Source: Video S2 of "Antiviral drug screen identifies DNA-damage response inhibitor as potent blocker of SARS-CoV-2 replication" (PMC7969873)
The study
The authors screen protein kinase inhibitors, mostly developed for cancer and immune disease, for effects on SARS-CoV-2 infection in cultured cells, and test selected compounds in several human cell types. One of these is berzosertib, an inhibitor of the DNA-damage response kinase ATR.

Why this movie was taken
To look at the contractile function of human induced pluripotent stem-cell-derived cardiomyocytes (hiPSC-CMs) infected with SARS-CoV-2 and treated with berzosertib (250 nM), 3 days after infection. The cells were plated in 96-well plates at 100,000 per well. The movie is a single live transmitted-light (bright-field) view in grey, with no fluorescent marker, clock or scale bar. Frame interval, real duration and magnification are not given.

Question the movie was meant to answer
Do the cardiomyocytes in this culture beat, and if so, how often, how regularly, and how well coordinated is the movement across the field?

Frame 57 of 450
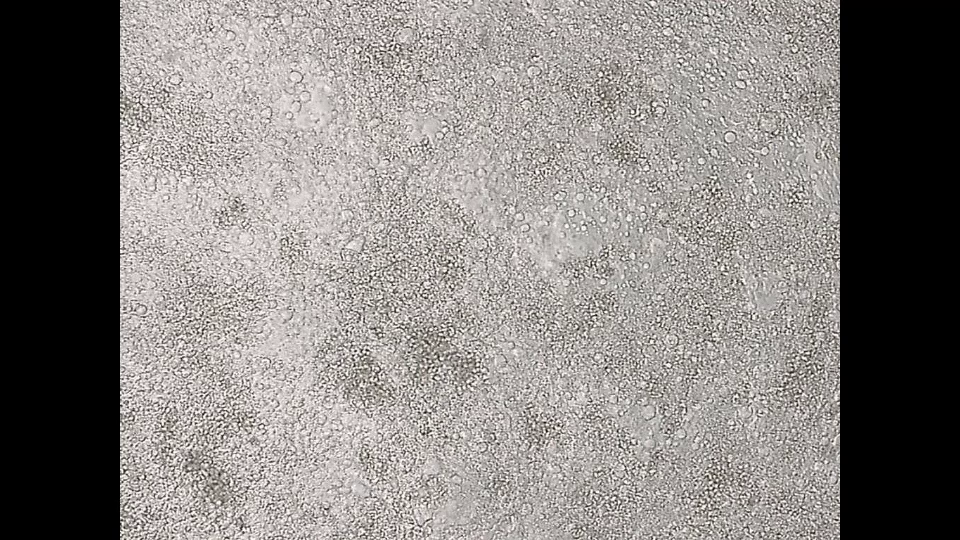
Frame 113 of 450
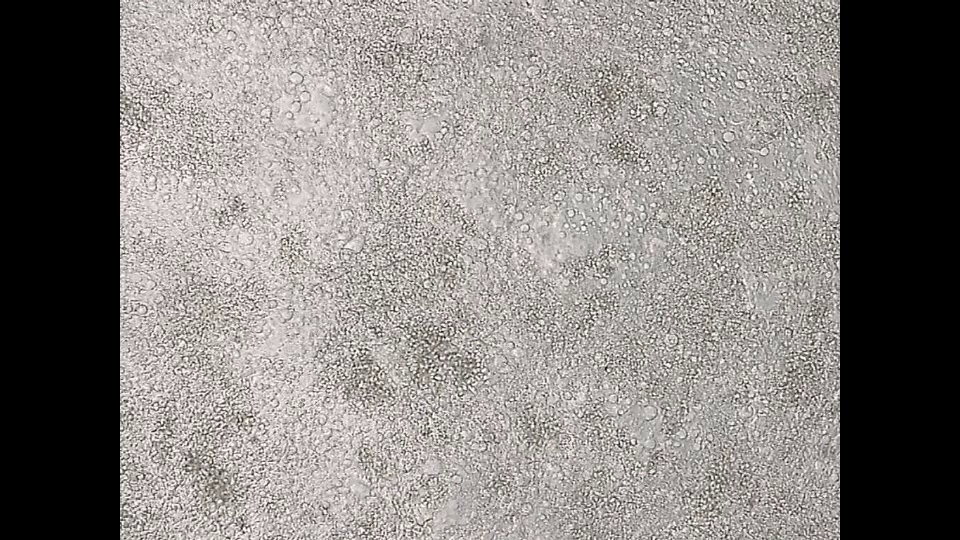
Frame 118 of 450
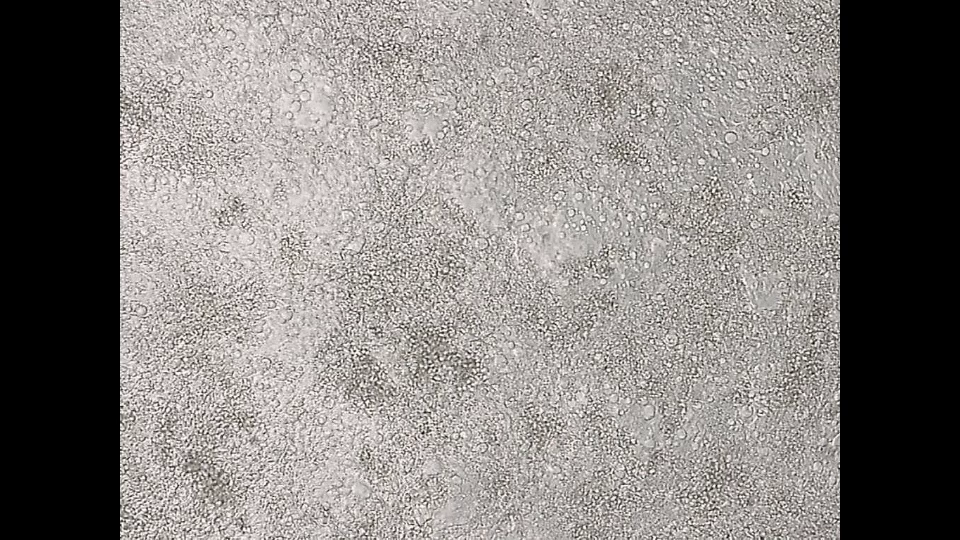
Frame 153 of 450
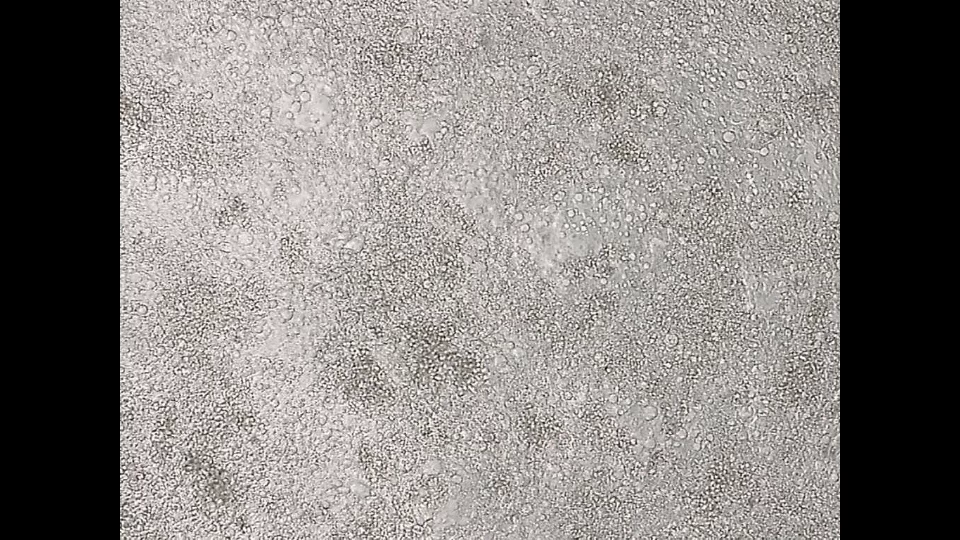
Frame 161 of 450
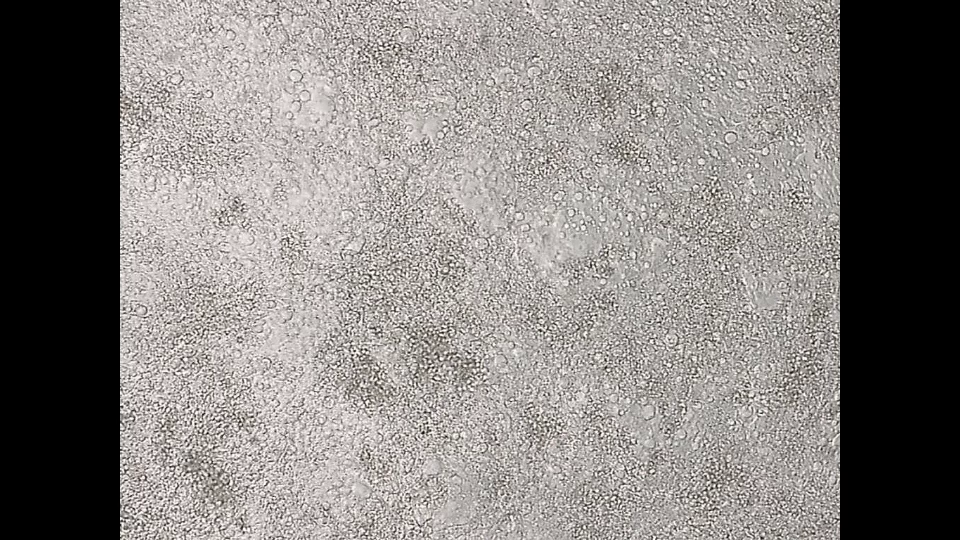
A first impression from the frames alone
Every beat has two mechanical parts, the second often reversing the first. Frames: in all ten complete beats an early pull peaks 2-3 frames after the start and fades by frame 5-6. A second displacement, often past rest in the opposite direction, peaks 10-13 frames after the start. Known: a stuck, thin layer should be damped, so a passive rebound of this size and delay is unlikely, and other hiPSC-cardiomyocyte sheets start contracting at several sites with different delays. Inference: one trigger drives two interleaved myocyte groups with different contraction time courses, perhaps atrial-like and ventricular-like cells, or less and more infected cells. The late group then stretches the early one. The background does not predict this, and a simple beat count would miss it or count it twice.

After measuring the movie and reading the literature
Heart-cell sheet moves twice in each beat
In all ten beats of one lab-grown human heart-cell sheet, some patches shorten first while most neighbouring late patches are stretched, and moments later the roles swap, a pattern resembling multi-peaked contractions already described in such sheets on hard surfaces.

The cause of this motion cannot be tested here: there is no calcium, voltage, cell-type stain, soft substrate or matched control. The motion itself is clear.

In 10 of 10 beats the sheet is displaced twice, first at one to three frames after onset and again at ten to thirteen. In each beat 69-79% of the roughly 680 sites moving in both phases move in opposing directions, against 32% in shifted maps. Template matching agrees in three of three beats, and kymographs show features tracing an S. It is not universal: about a third of sites have one peak only, and the early pull fades to about 60%, not to rest. The field as a whole neither shifts nor changes size appreciably, so stage motion and global focus change are poor explanations.

Strain shows neighbours taking turns. Eleven early foci shorten and then lengthen in 110 of 110 focus-beats; nine late foci do the reverse in 90 of 90, although two of the nine are barely stretched. Recoil should mirror the first map, which explains only 30% of the second. A second calcium release in the same cells should shorten the early foci again.

Shortening times fall into two clusters, which tempted the first reader, and me, to think of two cell groups. A simple simulation removes that argument: smoothly graded contraction durations in a sheet that cannot change size give the same two clusters and widespread reversal. Graded mechanical competition is therefore enough. Uneven drag or attachment remains possible.

The companion movie, probably infected and untreated, mostly has single humps (12-13% of sites with two), but it is sparse, injured and weakly moving. It validates the analysis and says nothing firm about virus or drug. The source paper reports beat rate, not waveform. Its Fig. 2 shows few infected cells under berzosertib, against an infection-patch cause.

The behaviour is known in kind. PMC9299844 reports beat-constant, locally varying, multi-peaked contraction in such sheets on glass and plastic, with uniform action potentials, mostly lost on detachment, and models strong cells stretching weak ones. What is left as new is the signed, complementary strain map in one treated well. Its use is practical: beat counters and motion-based drug tests can mistake the two parts for two beats or a long one. It is not evidence for atrial versus ventricular cells, infection or berzosertib.

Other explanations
Probabilities are exclusive and sum to about 100% with the best explanation (70%).
1. Two discrete myocyte classes (e.g. atrial-like/ventricular-like, infected/uninfected): 8%. For: fixed foci, bimodal times. Against: graded durations reproduce both; no markers; few infected cells in Fig. 2.
2. Same force course everywhere with uneven drag or adhesion (viscous pattern first, elastic later): 10%. For: a heterogeneous passive medium could reverse, and a third mode (4% of motion) swings again at about 14 frames. Against: focus strain decays smoothly to rest. Not simulated; not excluded.
3. Slow conduction or fixed local delay: 5%. Against: interspersed foci, plane-wave R2 0.01; late patches are stretched at once, but this does not prove they were activated then.
4. Second calcium release or after-contraction: 3%. Against: early foci lengthen in the second phase in 110 of 110 focus-beats. An after-contraction confined to other cells is untested.
5. Passive recoil: 2%. Against: late phase is as large as the early one, and a reversed scaled early map explains only 30% of it.
6. Lensing, focus or tilt: 2%. For: sharpness changes by up to 6%. Against: signed feature tracks and near-zero net motion. No z data.
7. Stage shift, codec or duplicate frames: <1%.

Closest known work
Nearest: PMC9299844 (opened).
Same: hiPSC-CM monolayers on glass or plastic, including 96-well plates; local traces with one, two or more peaks, varying over about 100 um, constant from beat to beat, with uniform action potentials. About 46% of squares were multi-peaked on plastic and 14% after detachment. Their model has strong cells stretching weak ones, then reversing.
Left as new: signed reversal measured over 69-79% of co-moving sites, complementary early and late strain foci, and its presence in a berzosertib-treated, virus-exposed well. In the passages read they report peak counts and durations, not signed strain maps.
PMC7511828 (opened in passages): motion vectors with field potentials; order and direction of motion separable from excitation. No early/late reversal in the passages read.
PMC13574337 (opened in passages): sarcomere tug-of-war on stiff gels; same principle, subcellular and largely stochastic, whereas this is fixed beat to beat.
PMC8886216 (opened in passages): multi-peak motion in beating cultures from changing delays between clusters; here the lag is fixed.
PMC5805275 (MUSCLEMOTION; not opened, search abstract only): motion-analysis tool.

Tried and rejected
- Whole-field shift, zoom or focus pulsation.
- Flow artefact: template matching and kymographs agree; same code gives mostly one peak in the companion.
- Late phase as a scaled mirror of the early one: R2 0.30.
- Travelling plane wave: R2 0.01.
- My own first reading that bimodal timing favours two groups: dropped, because graded durations give the same bimodality.
- Force-amplitude differences alone in a linear sheet: 0% reversal.

